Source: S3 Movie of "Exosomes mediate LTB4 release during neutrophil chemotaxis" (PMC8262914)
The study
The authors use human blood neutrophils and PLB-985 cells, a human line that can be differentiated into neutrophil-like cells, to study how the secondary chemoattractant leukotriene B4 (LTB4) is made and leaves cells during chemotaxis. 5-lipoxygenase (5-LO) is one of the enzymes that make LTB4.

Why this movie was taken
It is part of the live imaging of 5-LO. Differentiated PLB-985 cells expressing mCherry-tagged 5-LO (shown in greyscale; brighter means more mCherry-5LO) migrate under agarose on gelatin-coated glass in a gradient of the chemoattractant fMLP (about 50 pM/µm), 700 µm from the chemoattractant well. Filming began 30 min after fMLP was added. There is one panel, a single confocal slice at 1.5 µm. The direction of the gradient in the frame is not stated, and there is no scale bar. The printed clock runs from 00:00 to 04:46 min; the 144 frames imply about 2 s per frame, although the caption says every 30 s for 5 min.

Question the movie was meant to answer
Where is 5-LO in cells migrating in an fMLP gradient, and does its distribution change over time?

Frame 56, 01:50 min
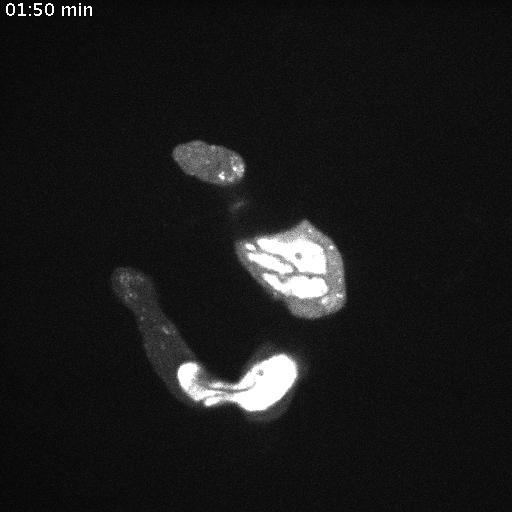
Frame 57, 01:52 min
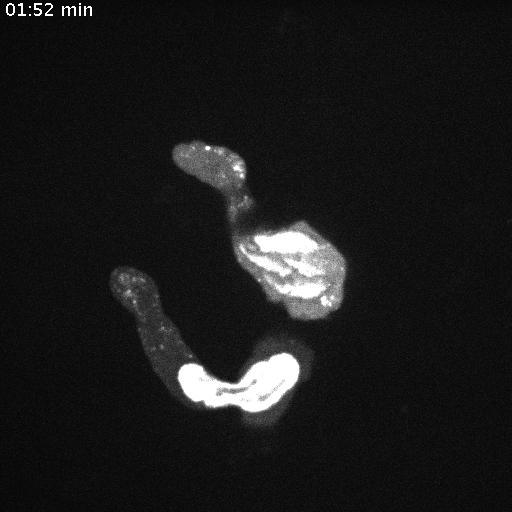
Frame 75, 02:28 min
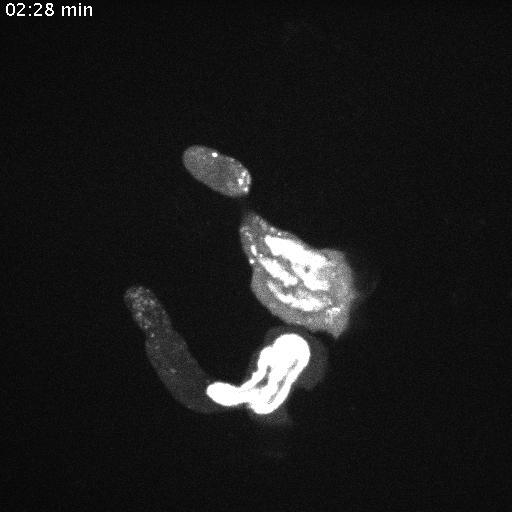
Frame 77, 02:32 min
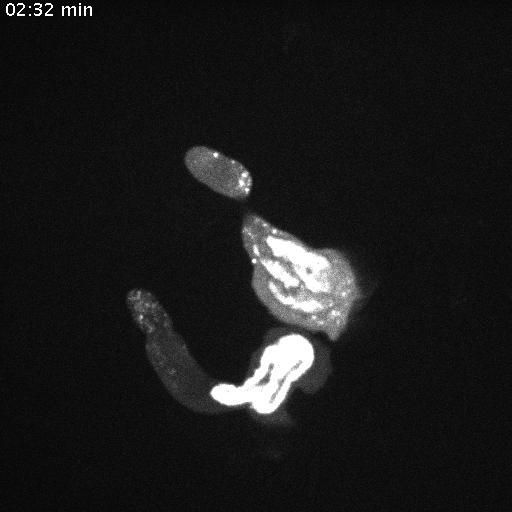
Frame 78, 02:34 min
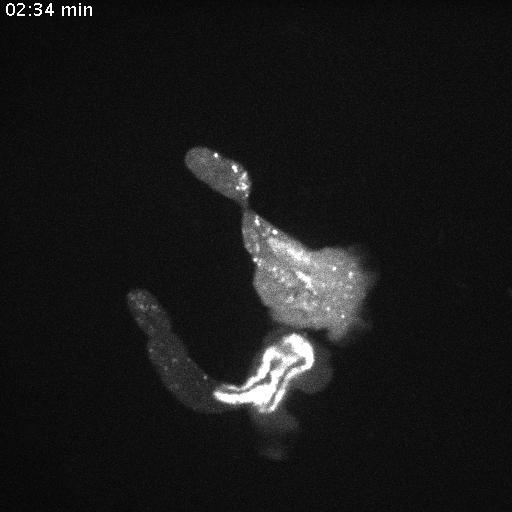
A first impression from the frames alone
5-LO puncta gather in one front corner about a minute before it becomes the new protrusion. Seen: small puncta collect at this corner at about 01:38–01:52 and again at 02:18–02:28. They scatter in between. The corner extends beside the neighbour from about 02:54, and puncta fill it by 02:58. The notes date the persistent front group from about 03:00, but its position appears marked earlier. Inference: vesicles carrying 5-LO could mark or bias the next front, perhaps by releasing LTB4 locally. Alternatively, the corner could be a thick pocket that collects cytoplasm and is also where protrusion starts. This is one event in one cell, with slice shifts at 01:52 and 02:34.

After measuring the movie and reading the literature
5-LO spots gather at an already-advancing cell corner
In one of three crawling neutrophil-like cells viewed, bright spots of the enzyme 5-lipoxygenase gathered at the front corner that later grew into a side arm, but that corner began advancing at the same time, and spot position did not predict where the edge moved next.

First, what went against the idea or could not be tested. The claim that 5-LO vesicles mark the next front needs them to arrive first, to predict edge movement, and to do so in other cells. They did not arrive first, they did not predict movement, and the two other cells viewed do not show it. LTB4 release, volume and inhibitors cannot be tested in these movies.

The reader described spots of 5-LO collecting at the lower-right front corner of the upper cell, scattering, collecting again, and a protrusion growing there about a minute later. This is one event in 1 of 2 cells in S3. The lower cell puts out several front lobes while its visible puncta stay in the tail, and the S4 cell keeps its large puncta at the rear and flanks; both by eye.

The gathering itself is there. It is plain by eye at frames 50-77. In 4 of 5 mask settings the corner holds 0.68-0.99 of the bright signal in 0.38-0.47 of the area; the fifth setting loses it, probably by masking the group along with the nucleus it touches. Counts of separate spots mostly follow area and clumping tests are mostly not significant. So a few bright vesicles sit there, not many more vesicles.

The scattering in between is not there: the group persists through frames 57-69. The later scattered look begins with a focal change at frame 78.

The one-minute lead does not hold. The edge at 30° was still until about frame 46, went from 37 to 52 pixels by frame 52 and on past 100 by frame 91, starting with the gathering. The arm formed at 30-50°, beyond the group at 10-25°. Counts did not predict movement 10-40 s later (partial r -0.12 to 0.12; planted prediction about 0.7), and intensity gave weak negative values. The nulls are wide, so this is lack of support rather than proof of absence.

The ordinary reading is that vesicles ahead of a nuclear lobe accompany the turn. Why they collect there is untested; a centrosome group is possible but unmarked.

Fig 2B prints these cells with an arrow to the lower right, roughly where the arm goes. The paper checks-LO vesicles more prominent at the rear, and Fig 7 draws release there. Vesicles reaching edges before protrusion are reported in HT1080 cells. What is left is a note from one cell: 5-LO puncta can also sit at an advancing front corner.

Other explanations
1. Slice, mask and shape artefact only (about 25%). For: many plane shifts (frames 57, 63, 78, 89, 90, 98, 99, 106); counts nearly follow area; clumping test mostly not significant; 1 of 5 mask settings loses the effect. Against: the group is plain by eye at 50-56 before the shift at 57, and 4 of 5 settings keep it.
2. Vesicles around a centrosome or Golgi that reorients with the turn (about 10%). For: compact, next to the nucleus; a group is seen again at 124-138. Against: no marker; untested.
3. Vesicles mark or bias the coming front, for example by local LTB4 release (about 5%). For: same flank, precedent in HT1080 cells. Against: simultaneous onset, offset from the arm by about 10-30°, no predictive correlation, absent in the 2 other cells, no release readout. The arm also points roughly along the paper's own direction arrow, so the gradient could set it without help from vesicles.

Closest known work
Nearest: PMC7190671 (opened). In HT1080 fibrosarcoma cells CD63 multivesicular bodies are frequently trafficked to protruding edges and fuse there, 'often before membrane protrusion'. Same: exosome-type vesicles at an active or future front. Differs: mesenchymal cells, fusion reporter, 35 cells; it notes leukocyte studies favour the rear. Left as new here: only one neutrophil-like cell with 5-LO puncta at an advancing front corner, with no lead time.
PMC4435734 (opened): exosome secretion stabilises protrusions; CD63 bursts precede adhesions by a median of 2 min; the reporter was not enriched in the first flat protrusion. Cancer cells.
PMC12227070 (opened): magnetically moved Rab25 endosomes drive protrusions. Different vesicle, causal test.
PMC12922757 (opened by keyword): 5-LO/FLAP on nuclear-envelope-derived vesicles in neutrophils; no front-marking claim in the passages read.
PMC4711796 (opened): summary, trailing-edge release.
PMC8262912 (search result only): retraction of the original version; the source is its republication.

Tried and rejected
Segmentations in checks took in the neighbour's nucleus or masked the punctum group; a check leaks slightly above 50° at frames 72-83, so those sectors were left out of the lag tests.
The a check nuclear mask missed thin lobes; rechecked in a check, where 4 of 5 settings agree and one does not.
Raw lag correlations were negative: counts 0.00 at 10 s, -0.34, -0.47, -0.56 at 20-40 s. Radius alone gave similar values (-0.19 to -0.75), hence the partial tests.
One within-block count correlation was positive (0.72-0.75, frames 90-98), in a short stretch when the arm already existed.
A check clumping: merged bright puncta count once, so weak either way.
After frame 78 nuclear folds contaminate intensity, and the corner then shows less than its area share (0.10-0.22 vs 0.36-0.40).
Searches for centrosome position and front 5-LO vesicles gave no direct match.

